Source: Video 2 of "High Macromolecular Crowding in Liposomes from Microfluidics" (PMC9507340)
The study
The authors use PDMS microfluidic chips to make water-in-oil-in-water (W/O/W) droplets, with a macromolecule-rich water core (inner phase), a lipid-containing alcohol oil layer (middle phase) and surrounding water with Pluronic F-127 (outer phase). They want crowded, cell-sized compartments bounded by lipid with as little oil as possible. No living cells are filmed.

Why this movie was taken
It belongs to the tests of how flow acts on the oil layer during production; the outer-phase flow rate is raised above that of ordinary production. Transmitted-light greyscale view of one chip, single panel, no fluorescent marker visible. Inner and middle phases meet at the first (left) junction, the outer phase joins at the second junction, and droplets then travel right through a serpentine buffering channel towards the outlet. In the related figure the core holds 80 mg/mL bovine serum albumin and the oil is n-octanol with POPC, POPG and cholesterol; the exact mix here is not stated. The oil is less dense than the core. Frame interval and scale are not given.

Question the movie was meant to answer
What happens to the droplets and their oil layer, from the second junction through the serpentine, under high flow?

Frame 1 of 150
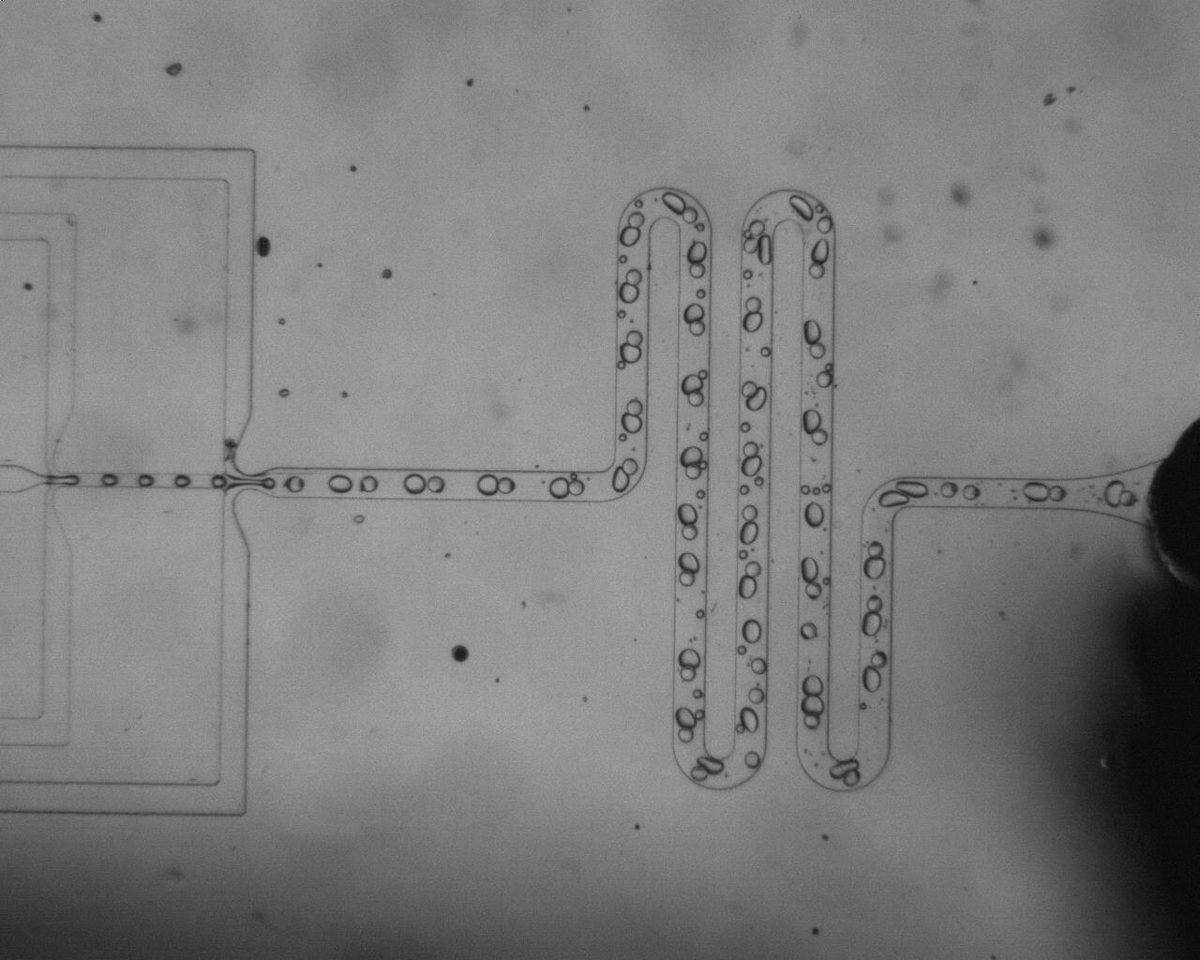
The system is a synthetic compartment being assembled by flow: a water core crowded with macromolecules (probably concentrated albumin, as in the related figure) inside an alcohol oil that carries lipid. In such emulsions, amphiphilic lipids settle at both oil-water faces, and Pluronic F-127 in the outer water stabilises the outside. As excess oil withdraws, the two lipid-coated faces can meet, leaving a cell-like boundary with little oil. Raising the outer flow tests whether shear strips that oil away cleanly or breaks the droplets apart.

Production is already running and the channel is full. Separate cores, still carried in oil, line up between the junctions, and at the second junction the outer water draws the oil stream into a thin neck that sheds droplets. Soon downstream, most are no longer simple concentric shells: a larger, thick-rimmed body sits against a smaller, rounder one, with small free droplets nearby. This suggests that core and oil are partly separating, with satellites pinched off by shear. The thicker rims may mark oil, which bends light more strongly, but without a label I cannot assign either partner. The larger bodies stretch in the bends, so they are soft, and many pairs persist to the outlet, so separation looks incomplete.

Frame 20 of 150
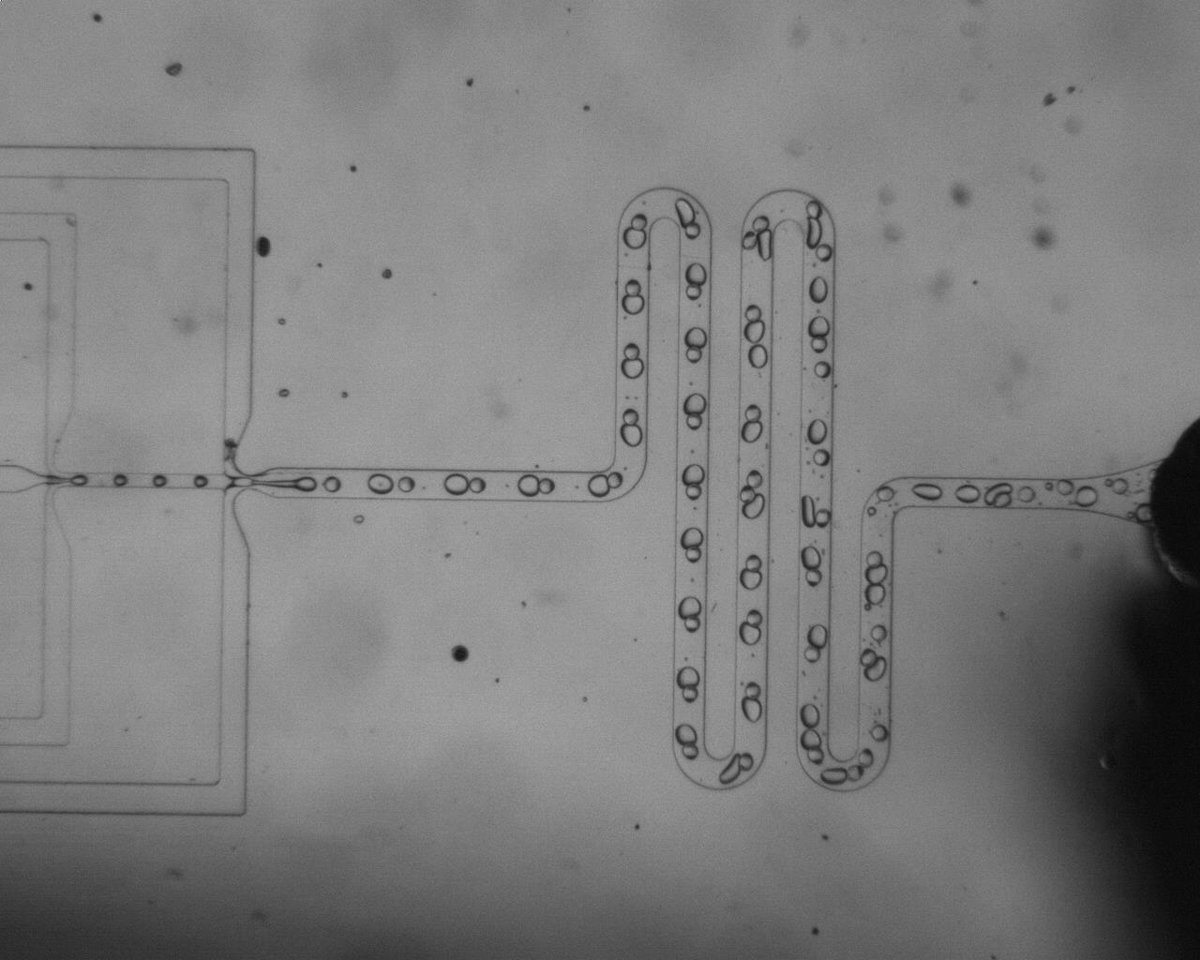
The chip makes droplets in a regular beat: orderly trains of pairs alternate with bursts of satellites. Four bouts begin in this interval, one every four to five frames, and each enters the early serpentine, moves down the legs and clears. Upstream, cores grow larger and sit closer together in step with each bout, so the beat is probably already present in the core and oil supply before the outer water arrives. Now the early legs carry evenly spaced doublets with only tiny fragments between them, while the later legs hold crowded, stretched and lone bodies.

The first note's picture of shells separating as they travel needs correcting. Just past the junction the partners are already apart, the smaller one leading, and along the straight channel the larger catches up and touches it. The larger body is still tied to the oil thread while the smaller is already free ahead and roughly the size of an upstream core. The smaller is therefore probably a core that has escaped most of its oil, and the larger mainly oil, though residual oil or hidden cores cannot be excluded.

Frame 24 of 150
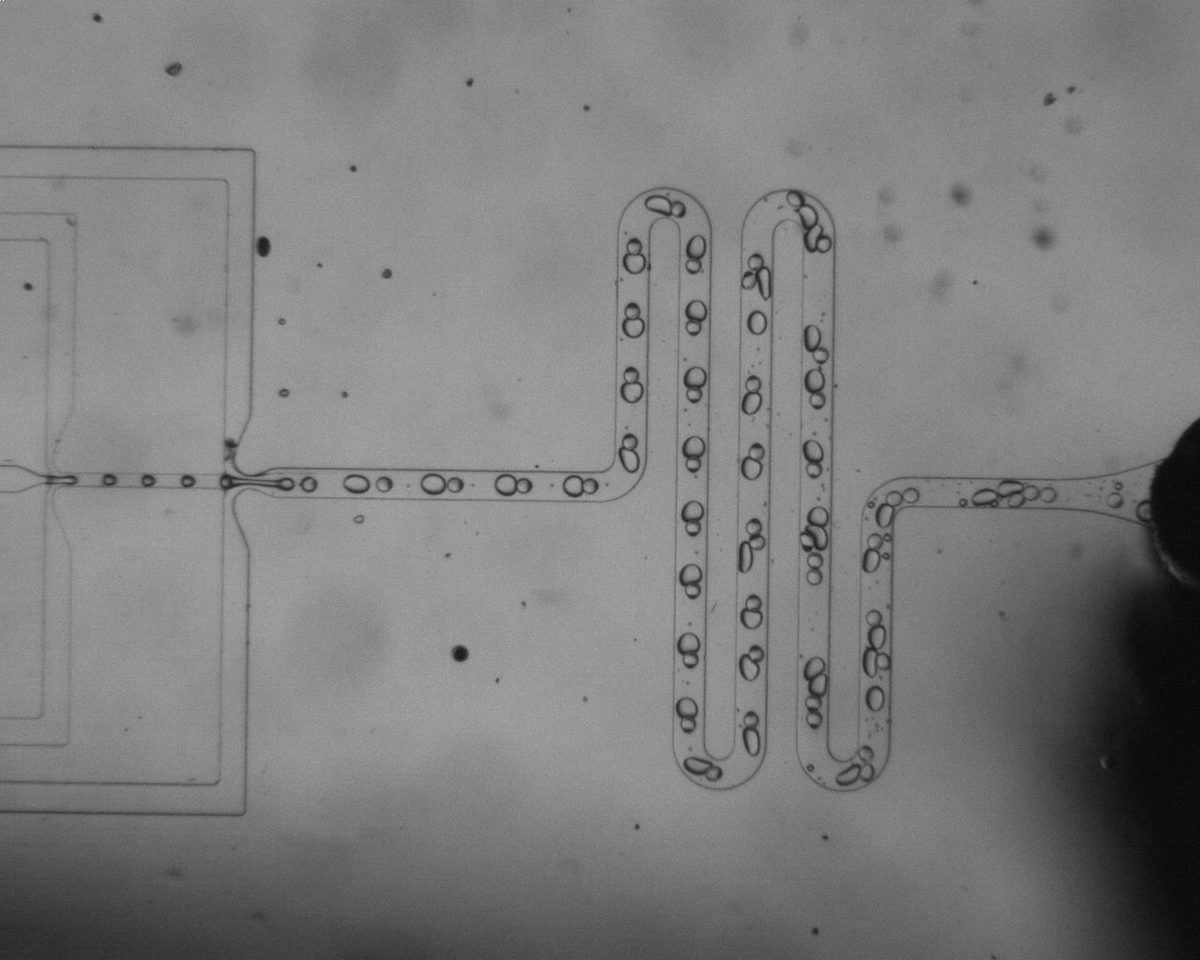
The chip passes through another bout of satellite shedding and then recovers. Triplets first fill the straight channel and first two legs, satellites next occupy the middle legs, and they are nearly gone from the early legs now, with some near the outlet. This progression fits one batch, built up over many successive breakups and carried downstream. At the height of the bout the cores waiting between the junctions are about a fifth larger in outline and a tenth closer together than just before it, and they shrink and spread again afterwards. The bout therefore probably reflects a passing change in how core and oil are supplied, not only in how the thread pinches.

In regular production, a core-sized body leads, free of the thread, while the bulb behind it is still tied on and smaller than the next larger body downstream. That bulb therefore probably swells as the thread feeds it, supporting a mainly oily larger partner. The gap closes along the straight channel, and the smaller partner still leads through the early legs. Persistent pairing could reflect adhesion between lipid-coated faces or simply shared flow. Later clusters and lone bodies show that the pairing is not uniform.

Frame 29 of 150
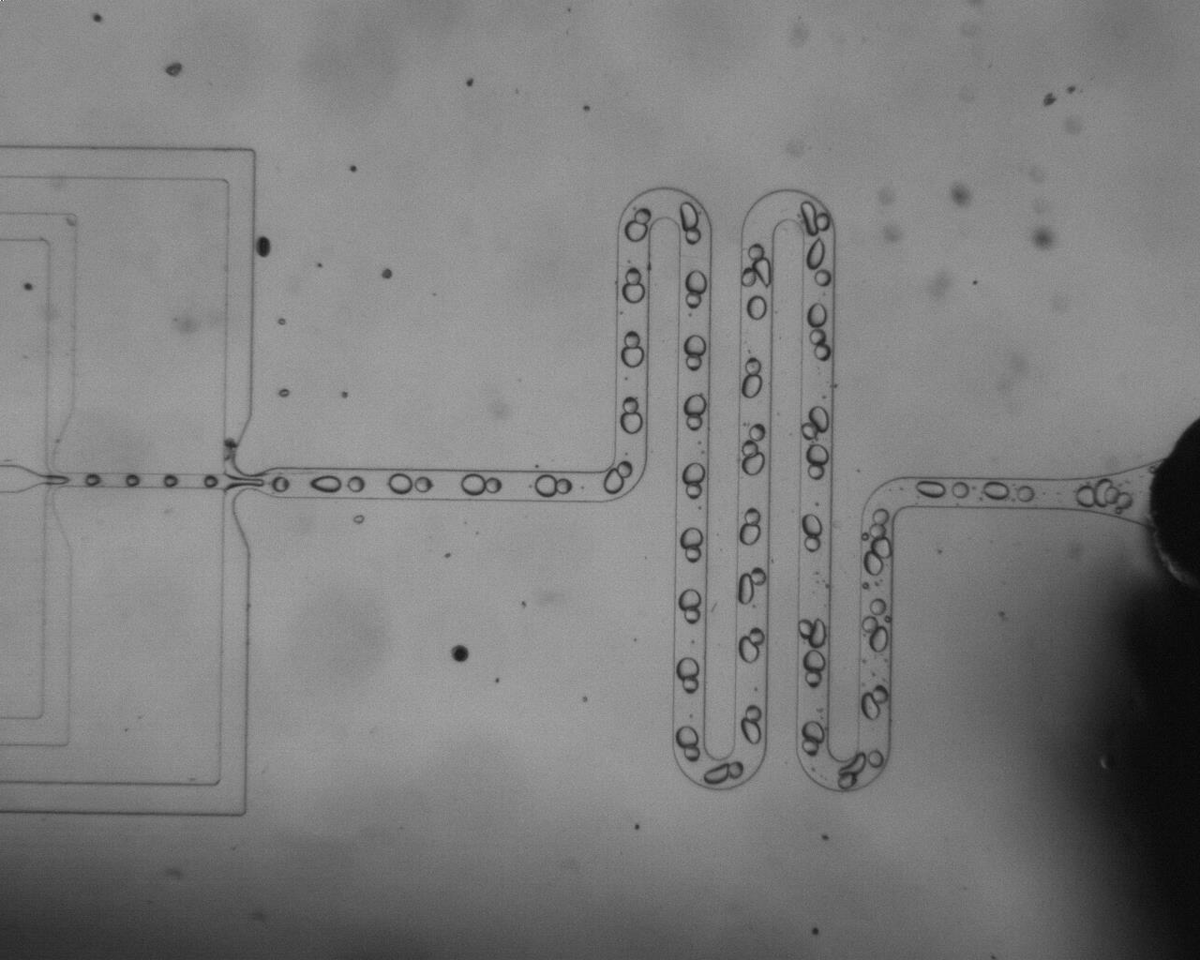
The chip goes through another cycle of order, shedding and recovery, on the same beat, which strengthens the case for a recurring instability. Regular doublets first fill even the third leg. Satellites then enter the first leg, spread through the first three, shift to the later legs, and are mostly confined to the last leg and outlet by now. Upstream cores again swell and close up as triplets form, then return to their smaller, wider-spaced state. The disorder therefore travels with the batch: neither transit time nor the bends alone appear to break up the pairs. Satellites probably disturb the spacing, letting neighbouring bodies bunch into clusters.

At the second junction a core-sized body has just come free beyond a very short thread, yet the young doublets behind the batch are clean, so a short thread probably just accompanies ordinary core release. Near the outlet, stretched larger bodies trail rounder ones across visible gaps, so lasting contact is not guaranteed and any lipid-mediated adhesion is probably weak, though those partners may be regrouped.

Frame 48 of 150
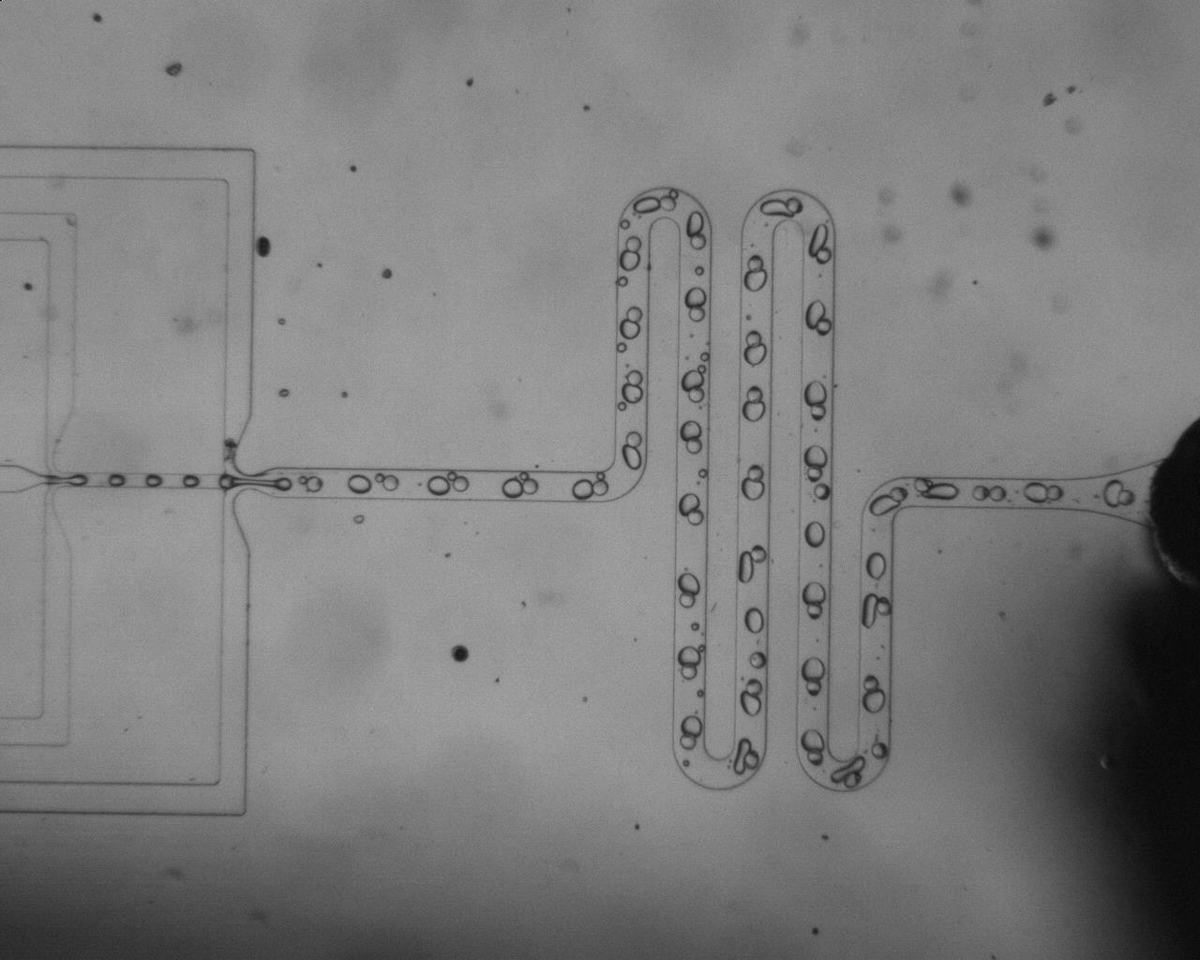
The chip continues to alternate between clean doublets and satellite shedding. Four more bouts pass at the same four-to-five-frame beat, all but the later legs are then nearly clean, and satellites now return.

The current bout shows how the satellites are made. Each fresh unit along the straight channel is a triplet, a larger body led by a core-sized partner and one smaller droplet, and the first leg carries about one satellite per doublet. Just past the junction, that droplet sits between the freed core-sized body and the bulb still on the thread. It is therefore probably the link between them, pinched at both ends. The core-sized bodies of these triplets look pale, whereas those of clean doublets carry a dark crescent on their leading face. In other octanol emulsions, surplus oil gathers in a pocket on one side of the core (PMC4735860), so the crescent may be residual oil, and shedding may leave less of it behind.

In the first leg the satellites lie along one wall, no longer nested against the pairs. Slower near-wall flow probably makes them lag, mixing them among later doublets. Lone larger bodies in the third and fourth legs confirm that pairing is not permanent.

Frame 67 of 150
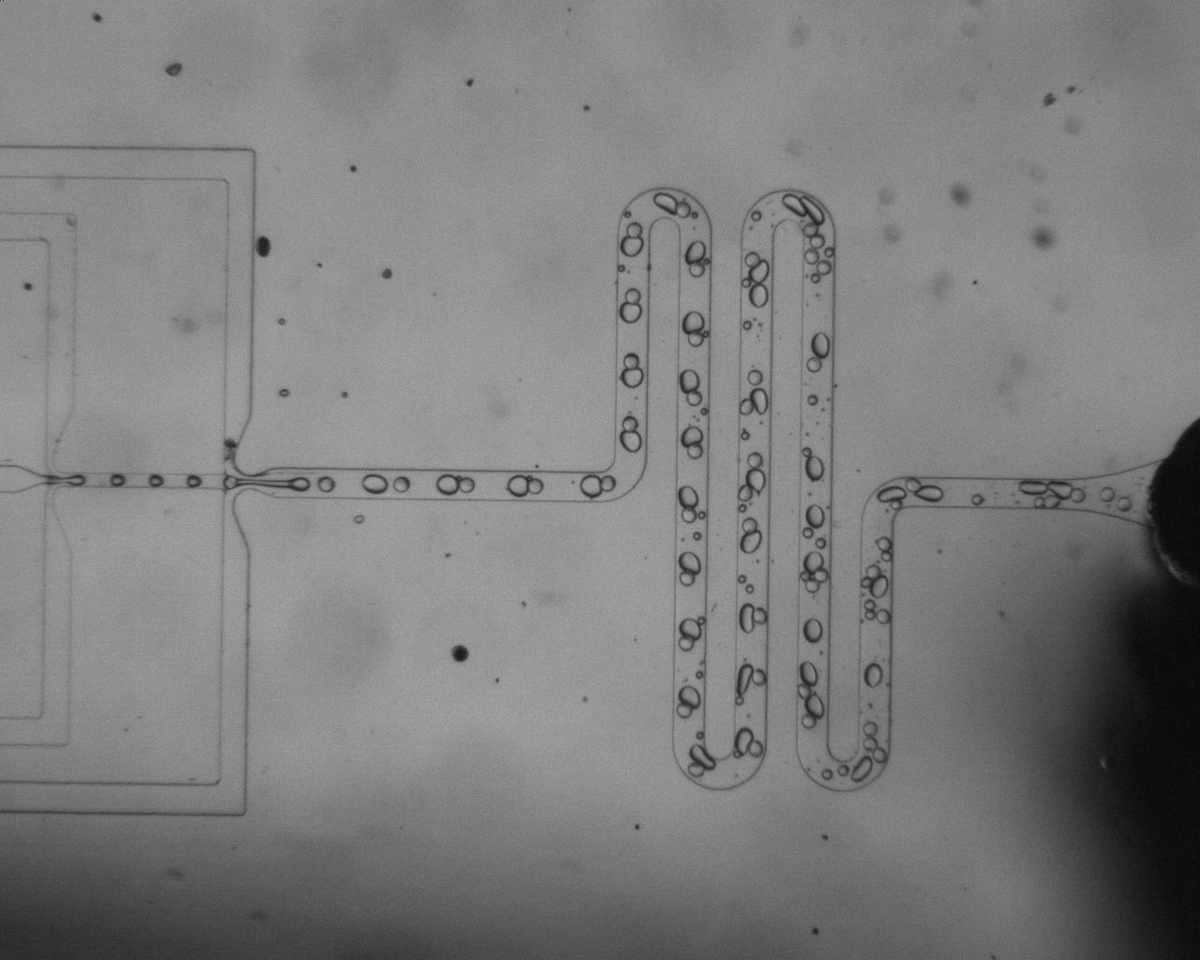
The second junction keeps switching between two ways of breaking the oil thread. The triplets of the previous frame give way to clean doublets, four further bouts come and go on the same beat, and doublets now fill the straight channel again. Through both modes, each fresh unit carries one core-sized partner. The cores themselves change, however: in each bout they are larger and closer together upstream, while the oil-rich partners freed downstream are smaller. The switch therefore probably begins in the core-to-oil supply, with the outer water turning it into a different pinch-off. In the current clean mode, the freed core-sized body leads the attached bulb with no droplet between them, so the connecting oil link probably retracts or merges instead of surviving as a satellite.

The older batches show the cost downstream. Satellites dot the second leg, and beyond it bodies bunch: entering the fourth leg, stretched larger bodies press behind a cluster of smaller ones. Larger, more central bodies probably outrun small near-wall ones and gather them up. High flow thus separates oil and core at birth, but leaves both mixed in the stream reaching the outlet.

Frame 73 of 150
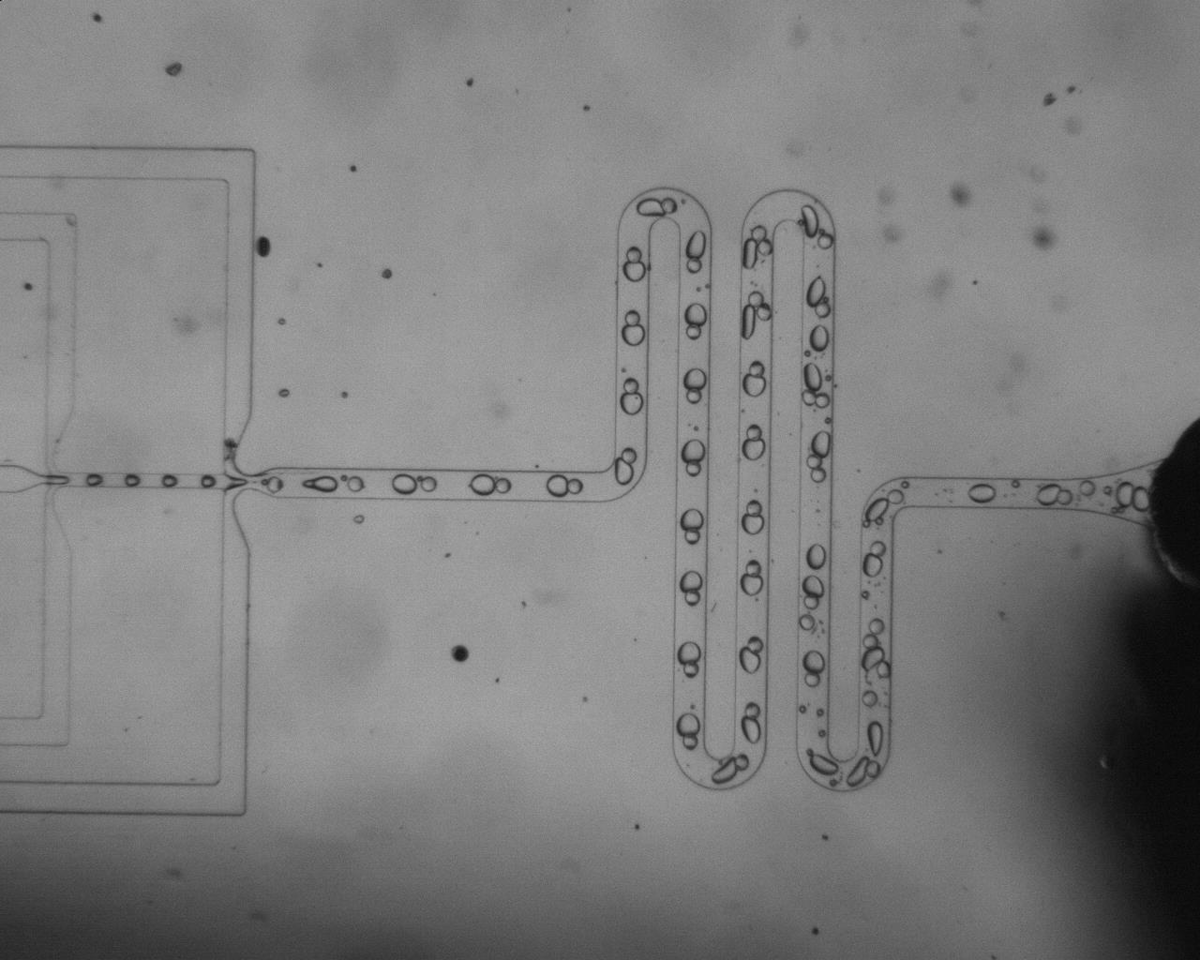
The chip completes another order-shedding-recovery cycle. Clean doublets first fill the first two legs, then triplets and satellites crowd the early legs before giving way to clean doublets again. Disorder is now largely confined to the later channel, with stretched bodies and fragments already appearing near the end of the third leg. At the junction the next bout is already starting: the two newest cores each have a small droplet just behind them, and the droplets shrink to nothing in the slightly older pairs ahead.

The second junction now shows how oil and core come to be paired. In the previous frame, a core sat at the neck while the oil bulb ahead remained attached to the thread. Now a core-sized body has emerged behind a detached bulb, whose upstream tail is probably rounding up under interfacial tension. Each core's passage may therefore interrupt the oil thread, so that roughly one oil body forms per core. Because the images catch different cycles, this sequence is reconstructed.

The smaller partner still leads most clean doublets into the second leg. Their survival through much of the third shows that travel and bending alone need not disperse pairs. Such order still does not amount to clean oil removal: oil-rich partners travel alongside the cores.

